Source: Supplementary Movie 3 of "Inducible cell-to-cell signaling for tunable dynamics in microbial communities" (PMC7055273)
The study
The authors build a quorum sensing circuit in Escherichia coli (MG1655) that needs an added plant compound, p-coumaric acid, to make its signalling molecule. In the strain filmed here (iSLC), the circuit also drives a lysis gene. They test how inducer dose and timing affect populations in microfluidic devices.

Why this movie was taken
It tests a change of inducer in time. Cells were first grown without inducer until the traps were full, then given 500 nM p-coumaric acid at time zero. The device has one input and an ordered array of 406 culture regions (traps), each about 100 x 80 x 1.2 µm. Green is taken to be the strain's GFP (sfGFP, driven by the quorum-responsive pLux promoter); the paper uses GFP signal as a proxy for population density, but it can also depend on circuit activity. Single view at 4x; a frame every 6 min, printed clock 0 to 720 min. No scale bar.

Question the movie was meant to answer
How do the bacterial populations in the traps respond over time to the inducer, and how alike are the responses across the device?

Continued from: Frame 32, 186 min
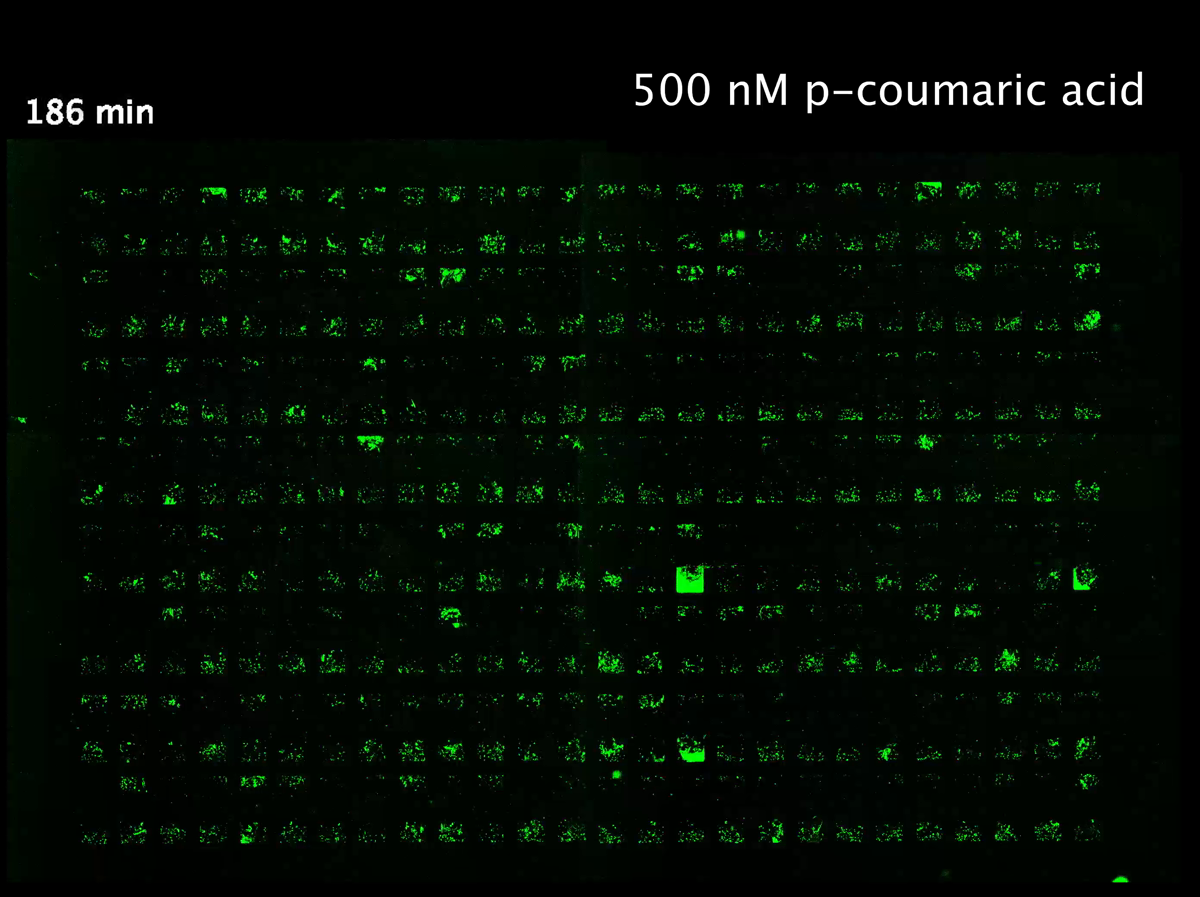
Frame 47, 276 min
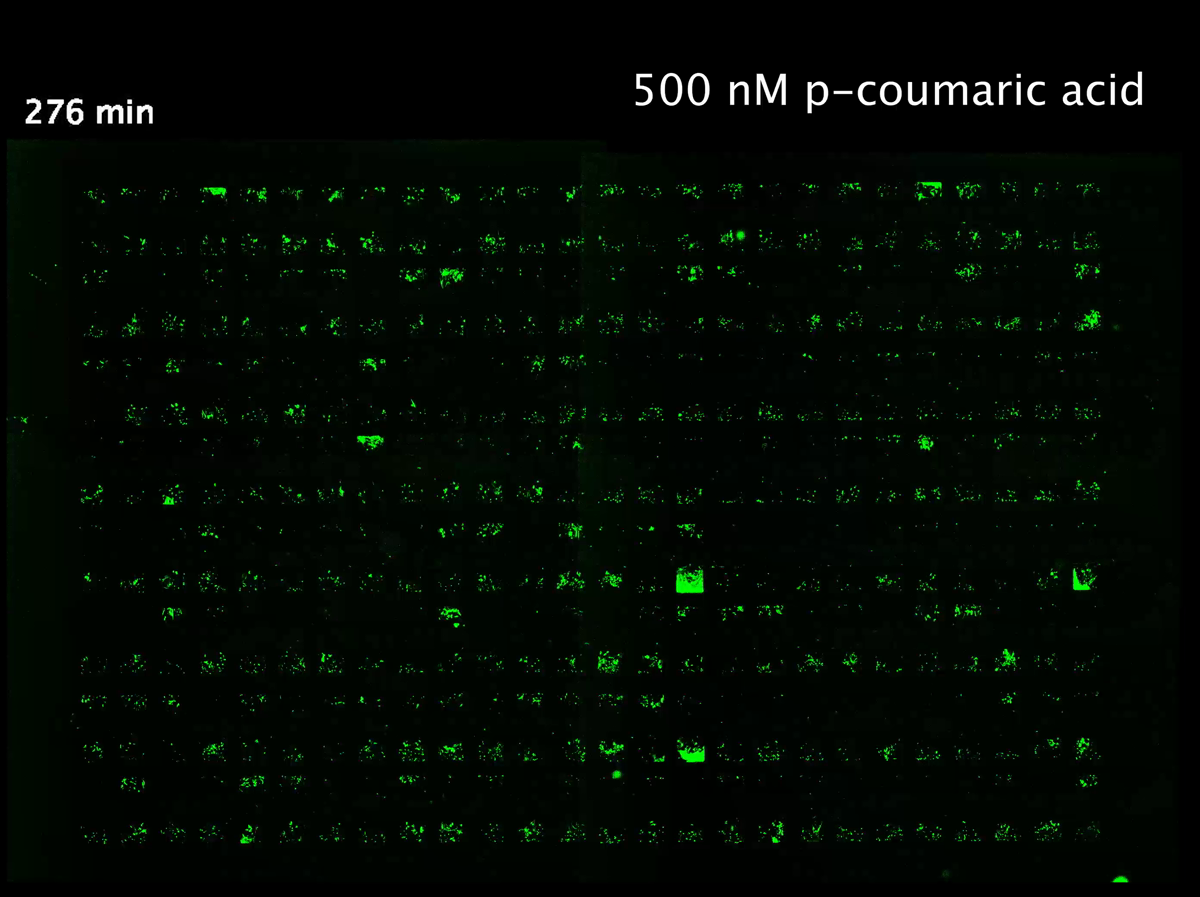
The populations keep losing sfGFP-bright clusters through 276 min, ever more slowly, with no burst of synchronized lysis and no regrowth of bright cells. The signal falls about 24% in these 90 min, to under a quarter of its peak. About 70% of the brightest spots at 186 min are still lit in the same place, after time for several doublings of healthy *E. coli*. They are therefore probably barely dividing, and some may be dead but intact. They keep most of their brightness, so bleaching is small; sfGFP is very stable, and switching off pLux alone would hardly dim a non-growing cell. Lysis or detachment explains the losses better.

A high dose probably holds the populations in attrition rather than letting them reset. In the companion movie, iSLC cells kept at 15 nM persist, while at 330 nM they brighten for about 70 min, then disappear, leaving a few fixed bright bodies. Silent survivors remain possible here.

The early bright trap's channel-side refill did not last, which argues against rapid expansion there. Its ragged front recedes while its base stays solid, and the strong trap two pairs below likewise thins above its persistent band.

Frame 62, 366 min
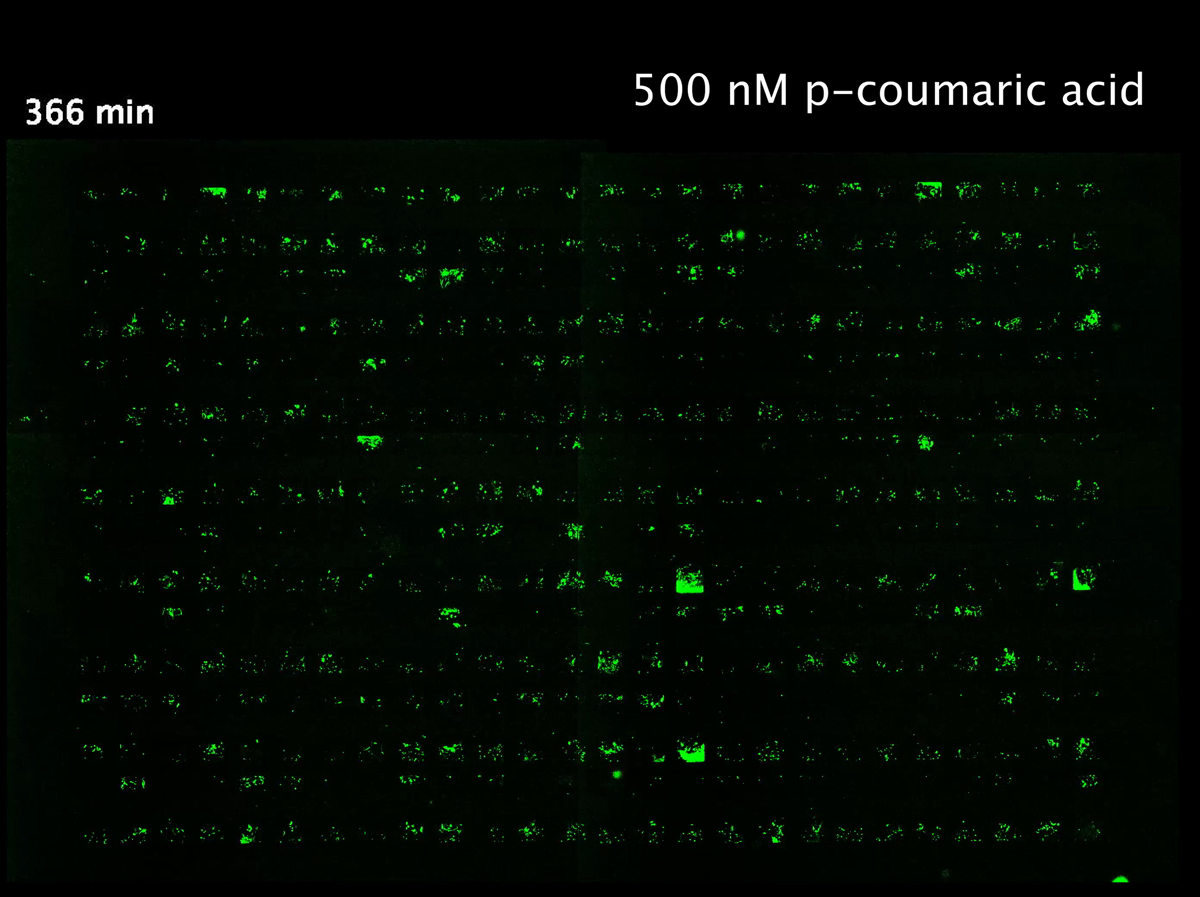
The populations are still losing sfGFP-bright cells, but slowly, with no synchronized lysis or general rebound by 366 min. Mean sfGFP falls about 9% in 90 min, and about four in five of the brightest spots at 276 min are still lit in the same place. Most of these cells are therefore probably dormant, arrested or dead but intact, so their sfGFP now says little about current pLux activity or living density.

The clearest change is in the early bright trap. Its dense population breaks gradually into speckles on the probable channel side, leaving a solid band toward the paired row. Cells seem to vanish in place, which fits patchy lysis better than a layer sliding out, and it weakens the idea that this whole population resists lysis. The strong trap two pairs below keeps a similar band almost unchanged.

The trap at the end of the early bright trap's row keeps its L-shaped solid patch but slowly loses the bright cells beside it. One cluster in the row above instead enlarges by about a fifth, perhaps by slow growth, so not every bright cluster is arrested.

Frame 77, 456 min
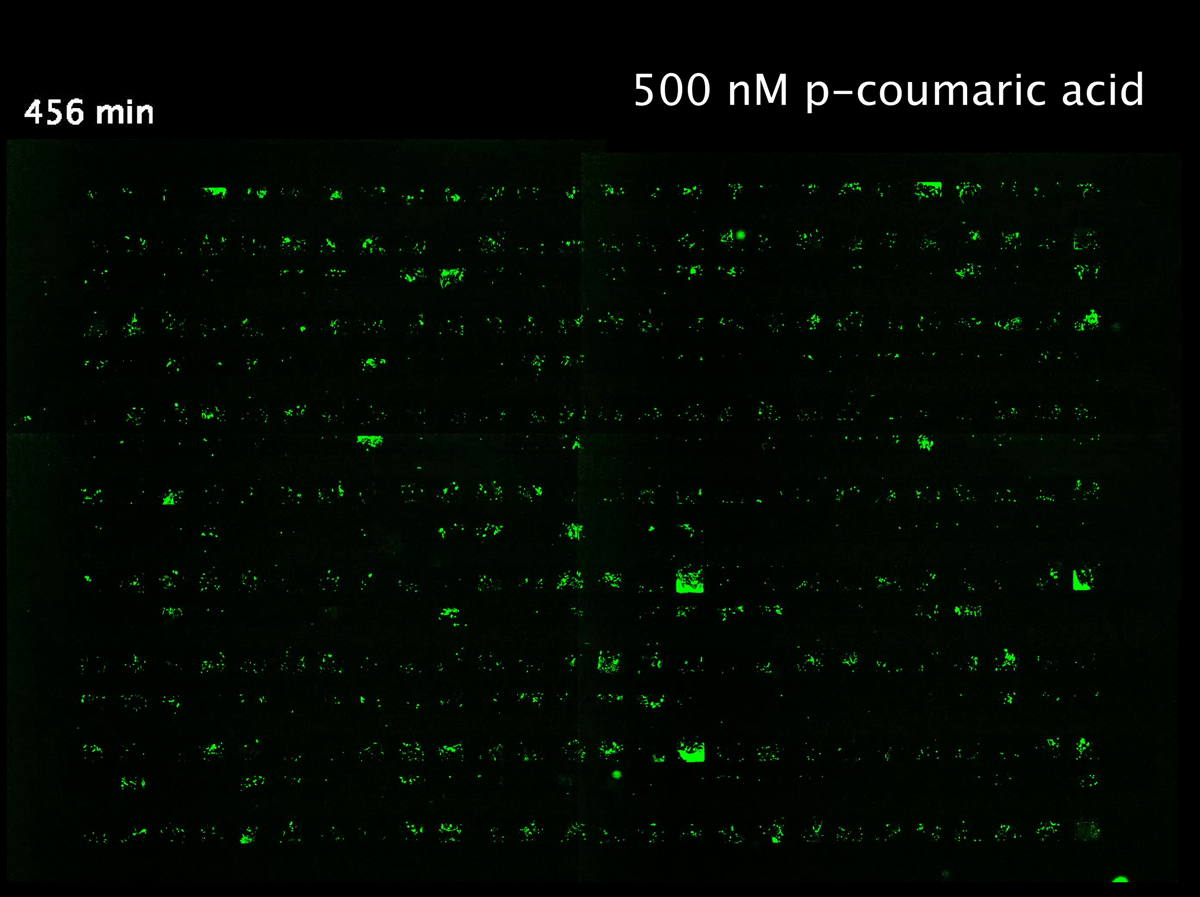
The populations have almost stopped changing. Mean sfGFP falls only about 7% by 456 min, and nearly nine in ten of the brightest spots at 366 min remain lit in place. The vulnerable cells have probably mostly gone, leaving arrested or dead but intact cells whose stable sfGFP records past expression. The early bright trap and the strong one two pairs below keep their solid bands toward the paired row. The trap at the end of the early bright trap's row loses a few more of the cells beside its solid patch.

A few traps may be starting to regrow. The last trap of the bottom row was a faint haze at 366 min and now has a clearer, dim, even signal across much of its area, about twice as strong, and a few others, including one in the lower row of the bottom pair, show hints of the same. Such a broad fill differs from the old bright specks and could be new growth of survivors with little pLux activity. It is too faint to separate from released sfGFP or focus effects, and there is no synchronized second cycle.

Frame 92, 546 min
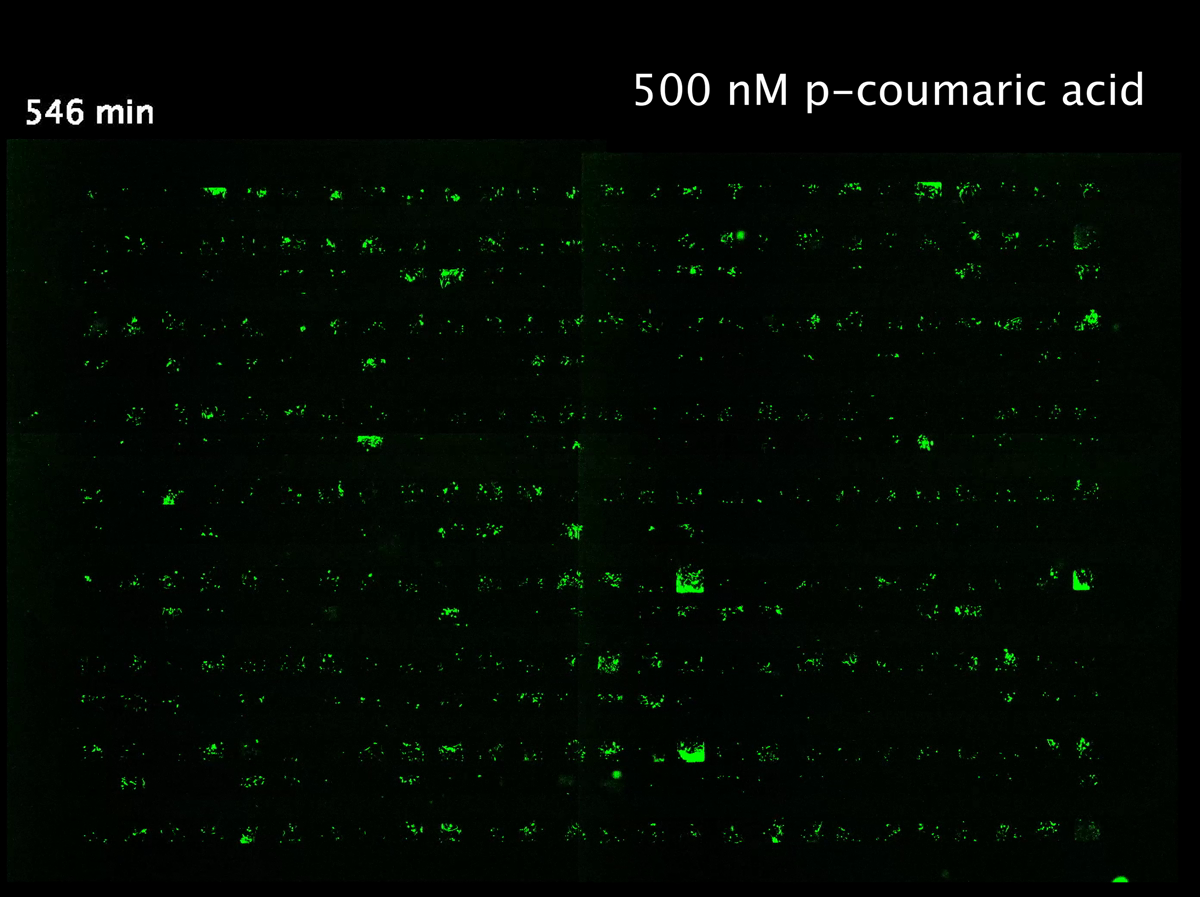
A few populations are probably regrowing from survivors, while most traps remain nearly static. The clearest case is the last trap of the second row. At 456 min it held bright specks over a faint haze, and from about 530 min a dim, fairly even signal spreads over much of its area. Similar weak fills strengthen in a few scattered traps, including neighbours in the lower row of the bottom pair. The last trap of the bottom row behaves differently: its haze brightens until about 480 min and then fades by roughly a quarter by 546 min, so that population may already have lost some expressing cells, or turned its expression down.

These separate timings strengthen the case for living cells, because released sfGFP should wash away and a focus change should affect adjacent traps together. The low, uniform sfGFP would fit young cells with little homoserine lactone, or variants with a weakened circuit.

Elsewhere, old bright clusters hold their places and only scattered specks vanish, as expected of arrested or dead cells. The early bright trap and the strong one two pairs below keep their solid bands. Any recovery is local and unsynchronized, perhaps because few traps retained a viable survivor.

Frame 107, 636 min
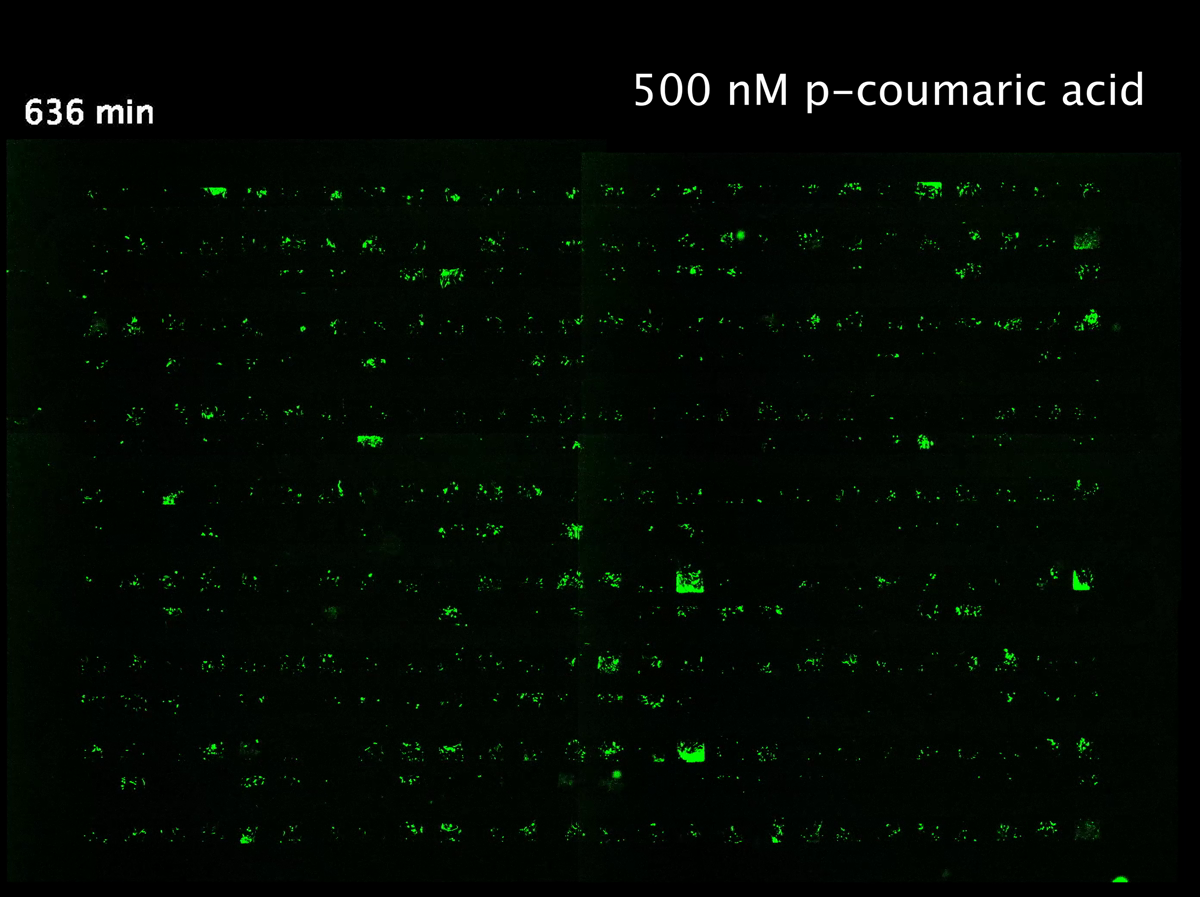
The regrowing populations are probably switching pLux back on, while nearly all other traps stay static. In the last trap of the second row, the dim fill keeps changing its internal pattern, and by about 624 to 636 min it is more than twice as bright as at 546 min and grainier, mainly in the half toward the paired row. This shifting is what a living, moving layer would show, unlike the fixed old specks, so it strengthens the case for regrowth. Brightening on the better-retained side again fits homoserine lactone building up there, which makes a weakened circuit a little less necessary as an explanation. The trap has not collapsed.

The last trap of the bottom row is dimmest at about 590 min and then brightens again, out of step with it. Weaker hazes become slightly clearer in a few other scattered traps, so recovery remains rare and unsynchronized. New specks along the channels at one device edge are probably shed cells or debris, of unknown source.

Elsewhere the old clusters and solid bands, including the early bright trap's, barely change. One exception, a narrow bright streak in a mid-device trap, lengthens from about 45 to 60 µm, as a growing filamentous cell or short chain would.

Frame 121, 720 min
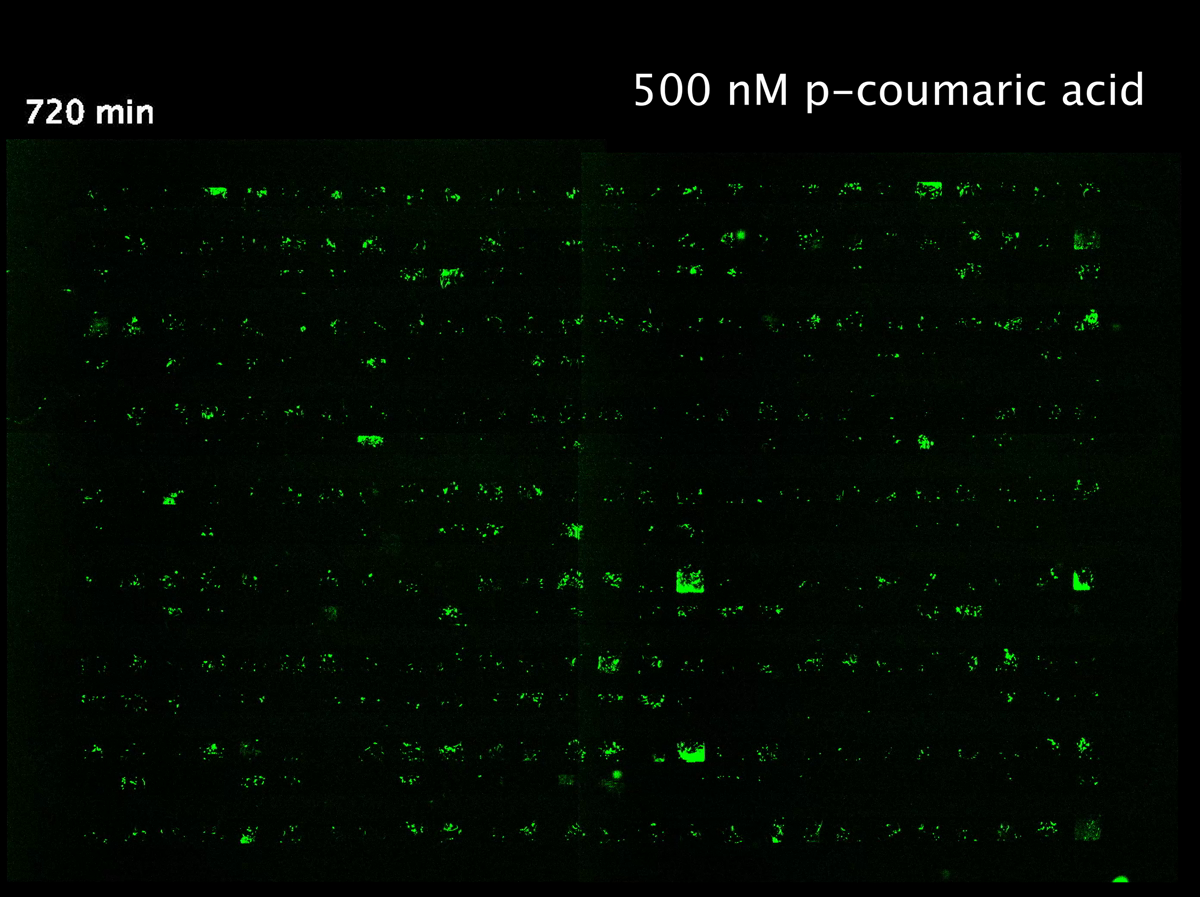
The regrown populations do not hold steady. The last trap of the second row is brightest at about 660 min and then loses roughly a third of its dim fill by 696 min, mainly where it had been brightest toward the paired row. A small second pulse of pLux activity followed by partial lysis would look like this; cells moving out or a fall in signal could also explain it. Meanwhile the last trap of the bottom row brightens past its earlier level, and the first trap of the fourth row and a few others fill slowly, so these populations keep their own time.

Elsewhere the old clusters stay fixed, but the lengthening streak in a mid-device trap loses most of its length in one step between 666 and 672 min. It may have been a filamentous cell or short chain that burst or was swept out.

Over 12 h, nearly all populations shared one pulse: sfGFP rose at once, peaked at about 66 min, halved by about 132 min and fell to under a fifth of its peak. No synchronized second cycle appeared, probably because this high dose killed most cells and kept most survivors from resetting.

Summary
The iSLC *E. coli* use p-coumaric acid to make a homoserine lactone that diffuses between cells and activates pLux, driving sfGFP, while the circuit also drives a lysis gene. At 0 min the filled traps show only faint, speckled sfGFP, as expected of a mostly uninduced circuit. Expression rises in nearly every trap from the first 12 min, doubles by 24 min and peaks at about 66 min, near four times the starting level. Bright cells are then lost, first on the channel side and later at the closed back: the mean signal is halved by about 132 min, under a quarter of its peak at 276 min and under a fifth at the end. There is no abrupt collapse. This is probably lysis of cells at different times outpacing growth, although single bursts are not resolved and outflow or lower expression could contribute. From 366 min most clusters barely change, so their stable sfGFP probably marks arrested or dead cells. A few traps gain a dim, even signal from about 366 to 540 min, probably regrowth, and the two clearest rise and fall out of step. No synchronized second cycle appears.

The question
Populations respond with one shared pulse, which fits a kill switch at this dose. Traps peak at about 54 to 78 min, and about 96% of them fall below half of their own peak by 276 min, with little general recovery by 720 min. Onset and direction are much alike across the device. Strength, rate of loss and final state differ: lower rows of pairs are dimmer and halve sooner (about 100 to 120 min, against 130 to 140 min for upper rows), a few dense populations persist, and rare traps probably regrow. The movie alone does not prove lysis or measure living density, because dark cells are invisible and sfGFP reports both expression and cell number. The paper's companion movies help: iSLC without inducer keeps its traps full, at 15 nM it persists, and at 330 nM it brightens for about 70 min and then disappears, leaving a few fixed bright bodies.

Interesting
Loss starts at the channel side, where cells are best fed, although signal should be retained better at the back. If the lysis protein is phage E, which bursts cells as they divide (PMC2912849), slow growth at the back could delay death. I am sure of the pattern, unsure of the cause. Slowing growth before induction, with cells imaged at high magnification, would test it.

Several populations that keep solid bands to 720 min were already among the brightest at 0 min. They could be variants with a leaky circuit and weakened lysis, or slow cells packed at the closed back. The association is moderately sure, the cause unsure. Recovering and sequencing these cells, then re-inducing them, would separate the two.

Scattered bright clusters stay fixed for hours, from about 186 min onward. Most probably are arrested, dormant or dead but intact cells; a rare cluster enlarges and one streak lengthens, so not all are inert. Viability dyes with high-magnification imaging, or inducer washout, would test this.

A few traps, clearest at the ends of the second and bottom rows, fill late with dim sfGFP that rises and falls separately. Regrowth is likely; whether these are circuit mutants or cells with little signal is a guess. A constitutive second reporter would show growth, and sequencing or added homoserine lactone would test circuit function.

